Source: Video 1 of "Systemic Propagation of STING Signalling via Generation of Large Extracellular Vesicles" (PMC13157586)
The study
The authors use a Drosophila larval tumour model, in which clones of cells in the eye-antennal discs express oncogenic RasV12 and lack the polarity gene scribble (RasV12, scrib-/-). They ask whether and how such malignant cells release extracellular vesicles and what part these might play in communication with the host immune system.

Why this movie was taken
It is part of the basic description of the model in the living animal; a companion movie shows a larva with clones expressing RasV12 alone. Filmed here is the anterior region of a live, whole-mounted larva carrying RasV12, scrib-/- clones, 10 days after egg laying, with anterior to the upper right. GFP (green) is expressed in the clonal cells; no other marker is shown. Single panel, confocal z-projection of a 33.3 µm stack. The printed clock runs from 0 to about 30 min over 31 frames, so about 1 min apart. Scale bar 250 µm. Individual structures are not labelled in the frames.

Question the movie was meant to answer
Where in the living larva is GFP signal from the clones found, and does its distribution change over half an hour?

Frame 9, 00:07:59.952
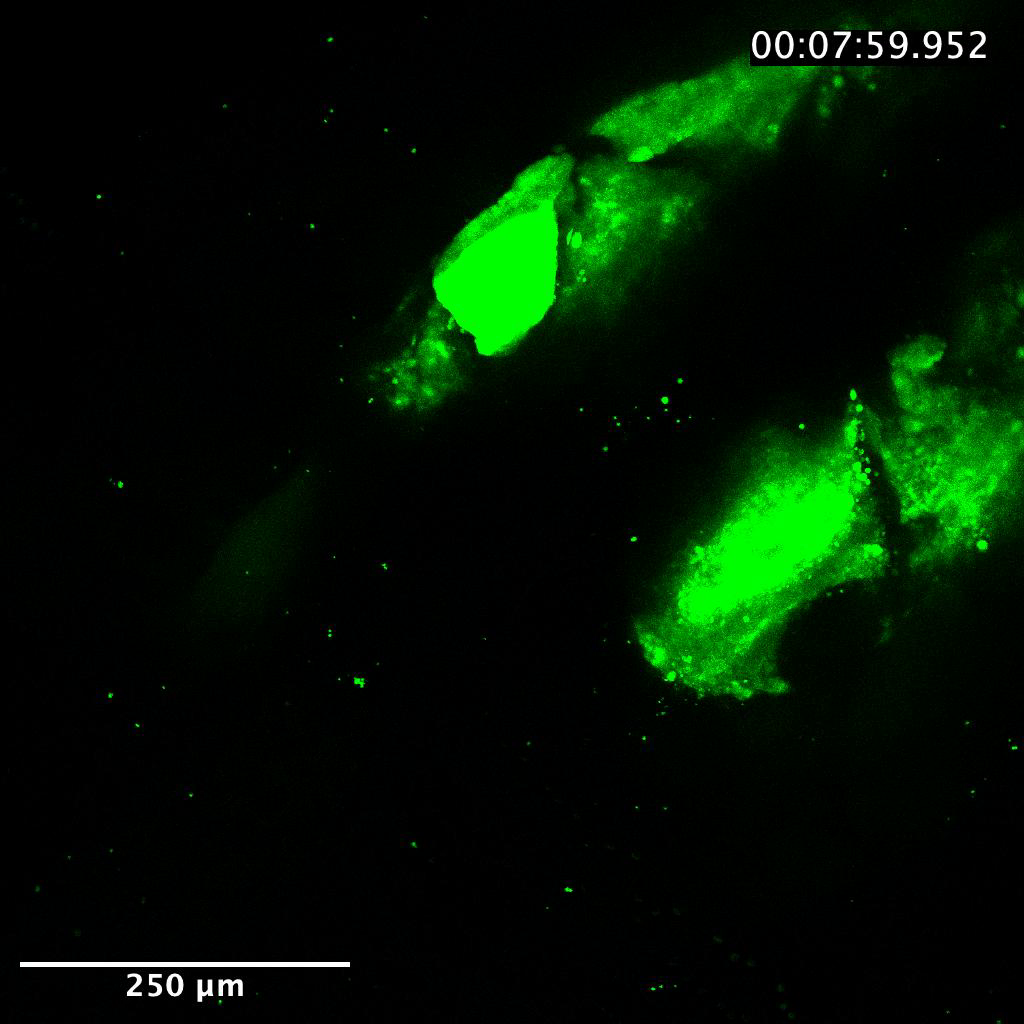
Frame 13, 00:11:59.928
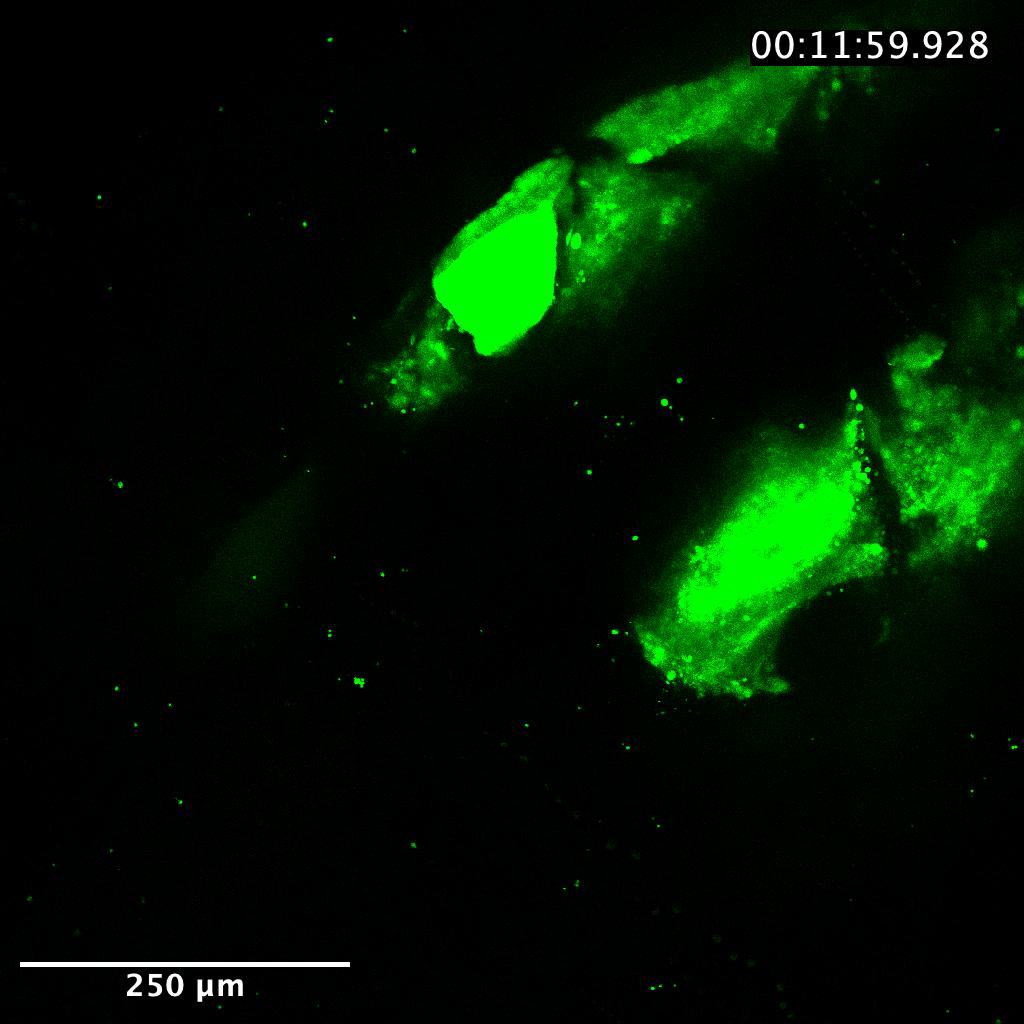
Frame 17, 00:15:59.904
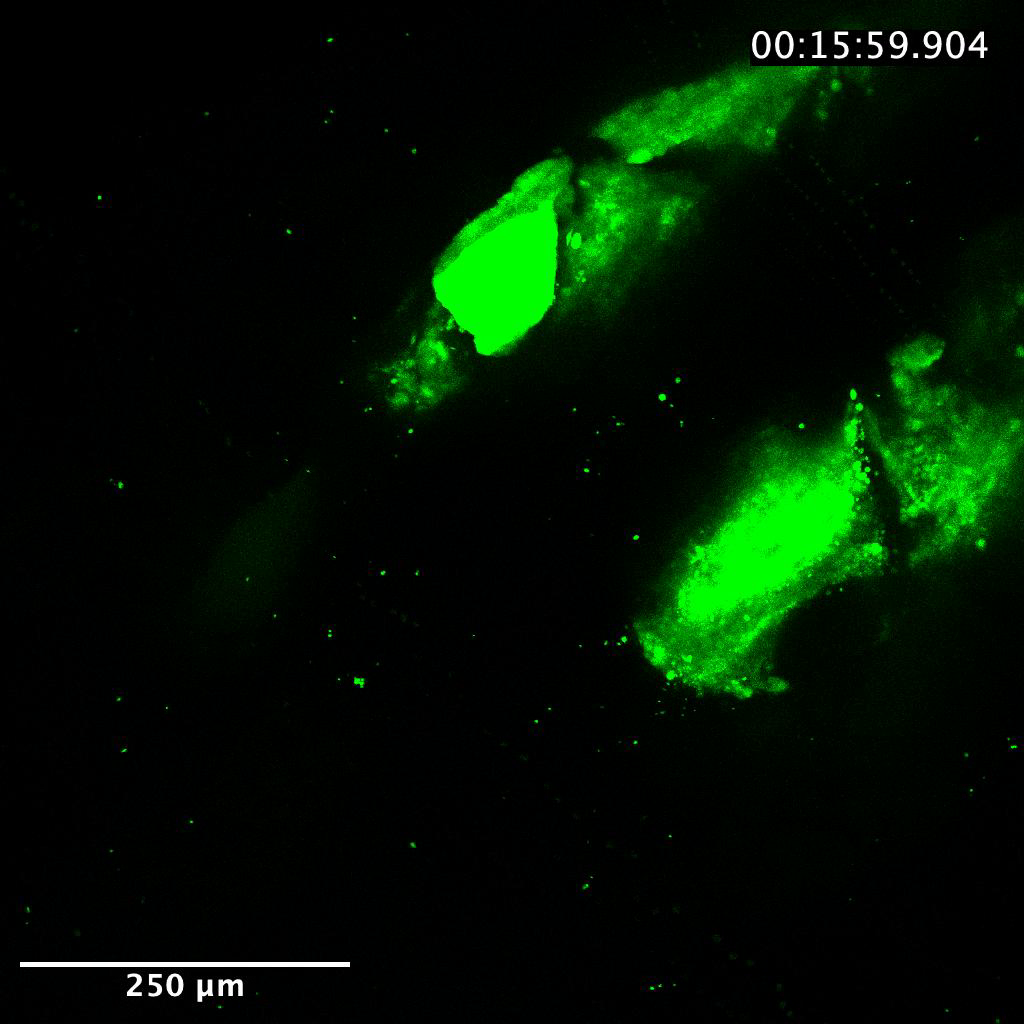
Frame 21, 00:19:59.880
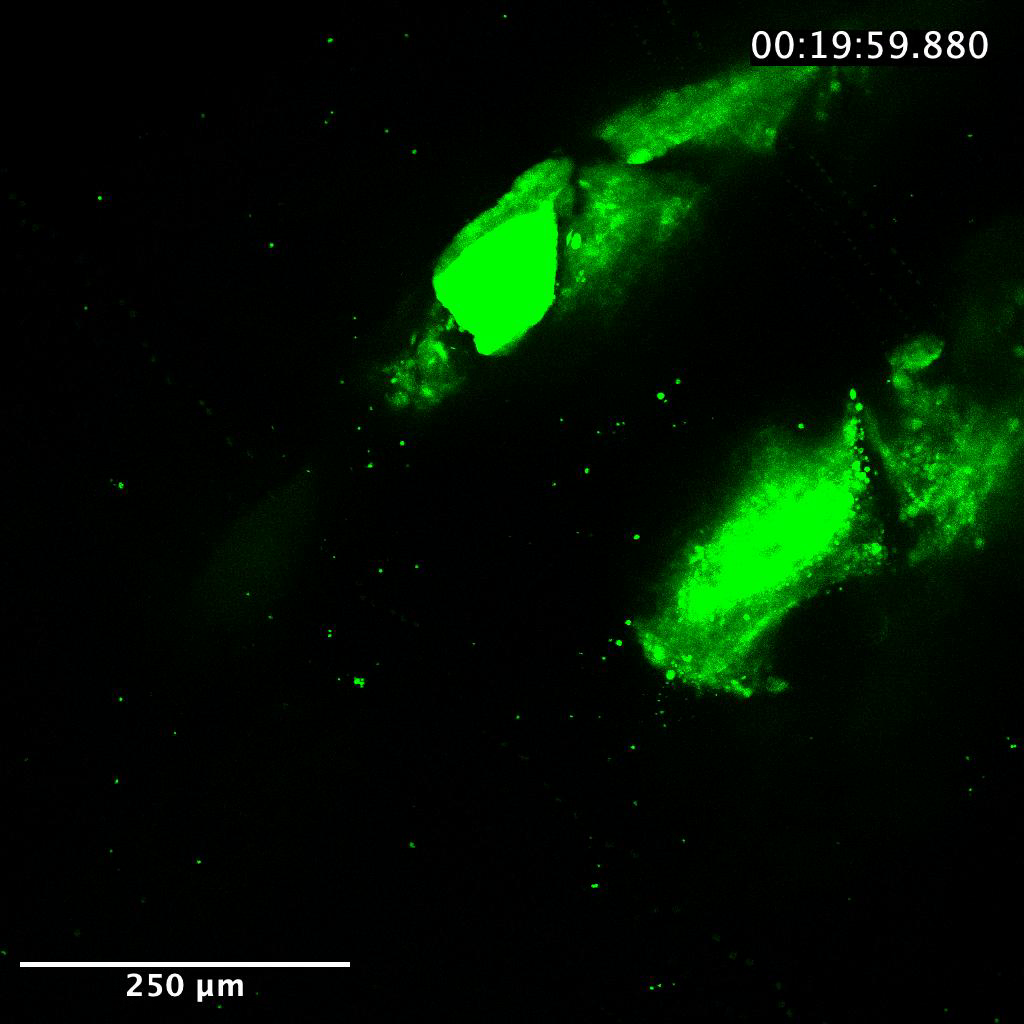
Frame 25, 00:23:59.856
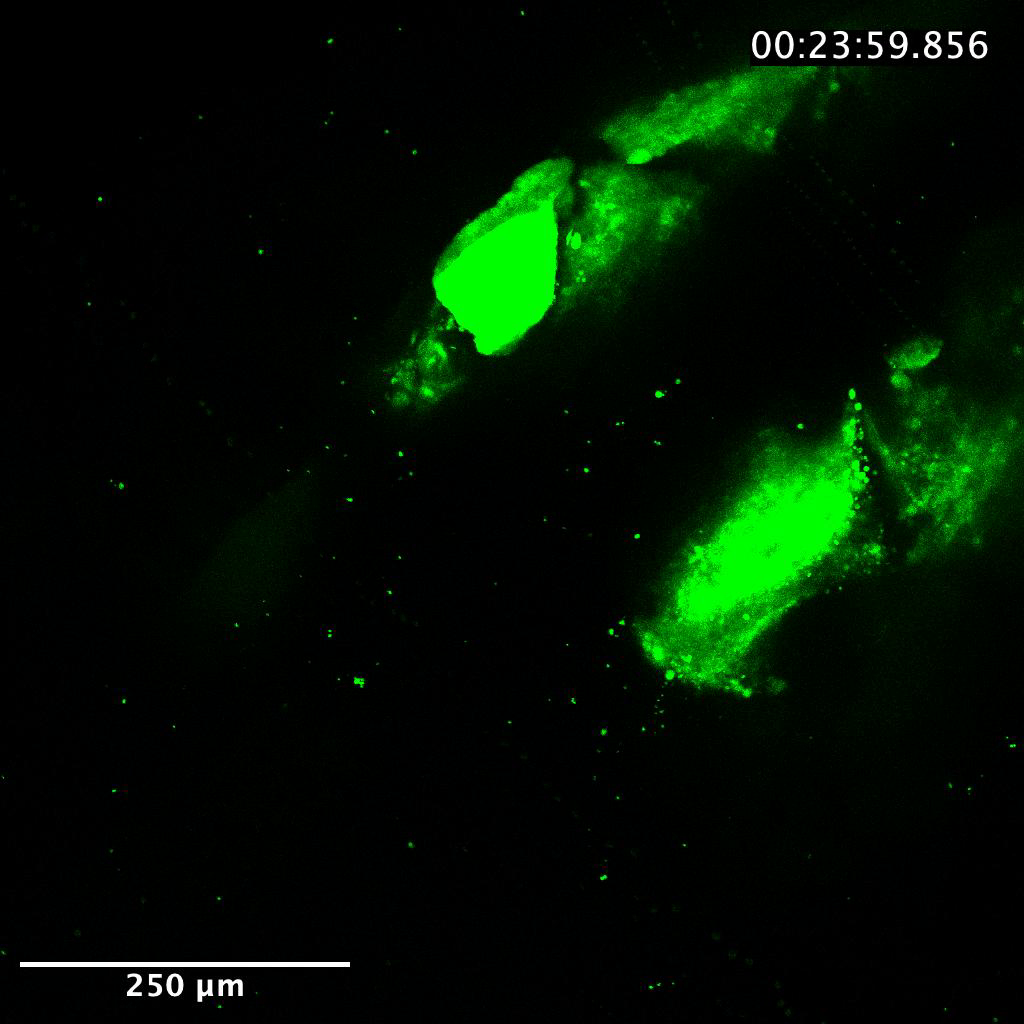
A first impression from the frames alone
A drifting GFP-positive particle stops abruptly and stays put. Frames: a punctum that becomes clear at about 7 min drifts posteriorly by roughly 25 µm until about 12 min. It then holds within a micrometre or two until 30 min, still bright. The notes recorded the drift but not the arrest. Established: particles in larval haemolymph can be caught by sessile haemocytes or stick to basement membranes. Inference: this is a change from mobile to bound, so it may be the nearest thing here to capture of tumour material by a host surface. A haemocyte that stopped crawling, or a particle settling on cuticle or glass, would look the same.

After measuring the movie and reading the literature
A drifting tumour particle stops and stays put
In one live fly larva with tumours, one bright green-labelled speck travelled about 26 micrometres in roughly six minutes, stopped within about a minute and stayed in place for the last 17 minutes while other specks kept moving around it; what stopped it cannot be seen.

What would decide the cause comes first, because none of it can be run on this movie: the depth of the stop, a haemocyte or basement-membrane marker, inert beads, and proof that the speck is inside the body. The claim kept is therefore small: one GFP-positive speck among 68 well-tracked ones, in one larva, securely changes from moving to stationary.

That change is seen. The speck enters the imaged depth at about 6-7 min, travels 26 µm posteriorly at 4.5-7 µm/min, and halts within about a minute at 12-13 min. It then holds to about 0.4 µm RMS for 17 min, apart from one wobble of 1-2 µm. It is the brightest object nearby and is found in every frame, so moving and resting speck are the same. The stage did not move, and neighbours kept moving at the same speed. A second, smaller speck slows and settles about 3 µm from a stationary one, but its track is less secure; one other track pauses and restarts.

Around it, up to 29 of the 68 tracks are stationary and 24-26 mobile. Whether the stationary ones were ever mobile, or are all tumour-derived, is untested.

The likeliest cause (about half, inference) is that a free particle touched a surface and stuck, either to a host surface or, as easily, to cuticle or glass, since the larva was bathed in medium and imaged from below. The main rival, about 35%, is a speck carried in a haemocyte that stopped. The paper shows such haemocytes, 7 of 24 mobile tracks are straighter than diffusion allows, neighbours do not move in parallel, and this speck moved at about 5 µm/min while its neighbours' mean drift was about 0.2. Against that, 17 of 24 tracks are within the random-walk range and larval haemocytes are reported quiescent.

The RasV12-only larva has almost no specks, and the detector would have found them, but it is younger and cannot test arrest.

The paper calls the specks freely floating and shows engulfment in a fixed haemocyte; Figs 1 and 2 and the supplement legends contain no arrest. The nearest opened work is adhesion of circulating blood cells at larval wounds. What is new is a single live example in a tumour-bearing larva, of a familiar kind and with unknown cause.

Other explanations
1. Speck inside a haemocyte that stopped moving (about 35%). For: GFP particles inside Pxn-positive haemocytes in the paper; 7 of 24 mobile tracks straighter than the 99th percentile of random walks; direction of mobile neighbours unrelated even within 25 µm (cosine -0.03 to 0.09), whereas simulated uniform flow of 2 µm/min gives 0.5-0.6; this speck moved unlike its neighbours. Against: haemocytes reported quiescent at this stage; no cell outline; 17 of 24 tracks are within the random-walk range and several have MSD exponents below 0.9; flow of 0.7-1 µm/min is only weakly excluded.
2. Passive settling on cuticle or cover glass, no capture (about 25%, part of the 50%). For: bathed in medium and imaged from below; brightness rises on arrival. Against: lateral motion continued two more minutes after brightness levelled.
3. Trapped in a crevice, clot or loose matrix (about 8%): not distinguishable.
4. Tracking swap, stage or focus drift, codec freezing, local fluid stopping (about 7% together): checks speak against each; compression may still hide sub-pixel jitter.

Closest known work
Nearest opened: PMC8728012: circulating haemocytes in Drosophila larvae meet a wound by chance and adhere (citing Babcock 2008, PMC2474562, not in the open collection). Same: a drifting object stops on a surface in a live larva. Differs: blood cells at wounds.
PMC13157586 (source, opened): same specks; engulfment in fixed cells; no live arrest found.
PMC8384253 (opened): live zebrafish, endothelial vesicles taken up by intravascular macrophages. Differs: vertebrate, not tumour, macrophages labelled.
PMC8396170 (opened): review; plasmatocytes adhere to RasV12, scrib tumours where basement membrane is degraded.
PMC3863427 (opened): larval haemocytes sessile until ecdysone.
PMC4358226 and PMC10897202 (search openings only): capture of tumour antigen, or vesicle-trap interaction, in mice.
Left as new: one secure live example of a GFP-positive particle changing from moving to stationary in a tumour-bearing larva; its cause is unknown.

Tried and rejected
Stage drift; tracking swap; halt of all nearby motion; uniform flow of 2 µm/min or more (simulated flow as positive control); pure diffusion for all specks, though step size alone fits a 1.7-3.4 µm sphere at 1-3 times water viscosity. Specks sharing one cell: one pair stayed 17-25 µm apart over 27 frames while moving 18 µm, wider than one haemocyte; not pursued. The 'start' of the static speck at (618,424) is a linking error. Ex vivo movies do not test arrest.

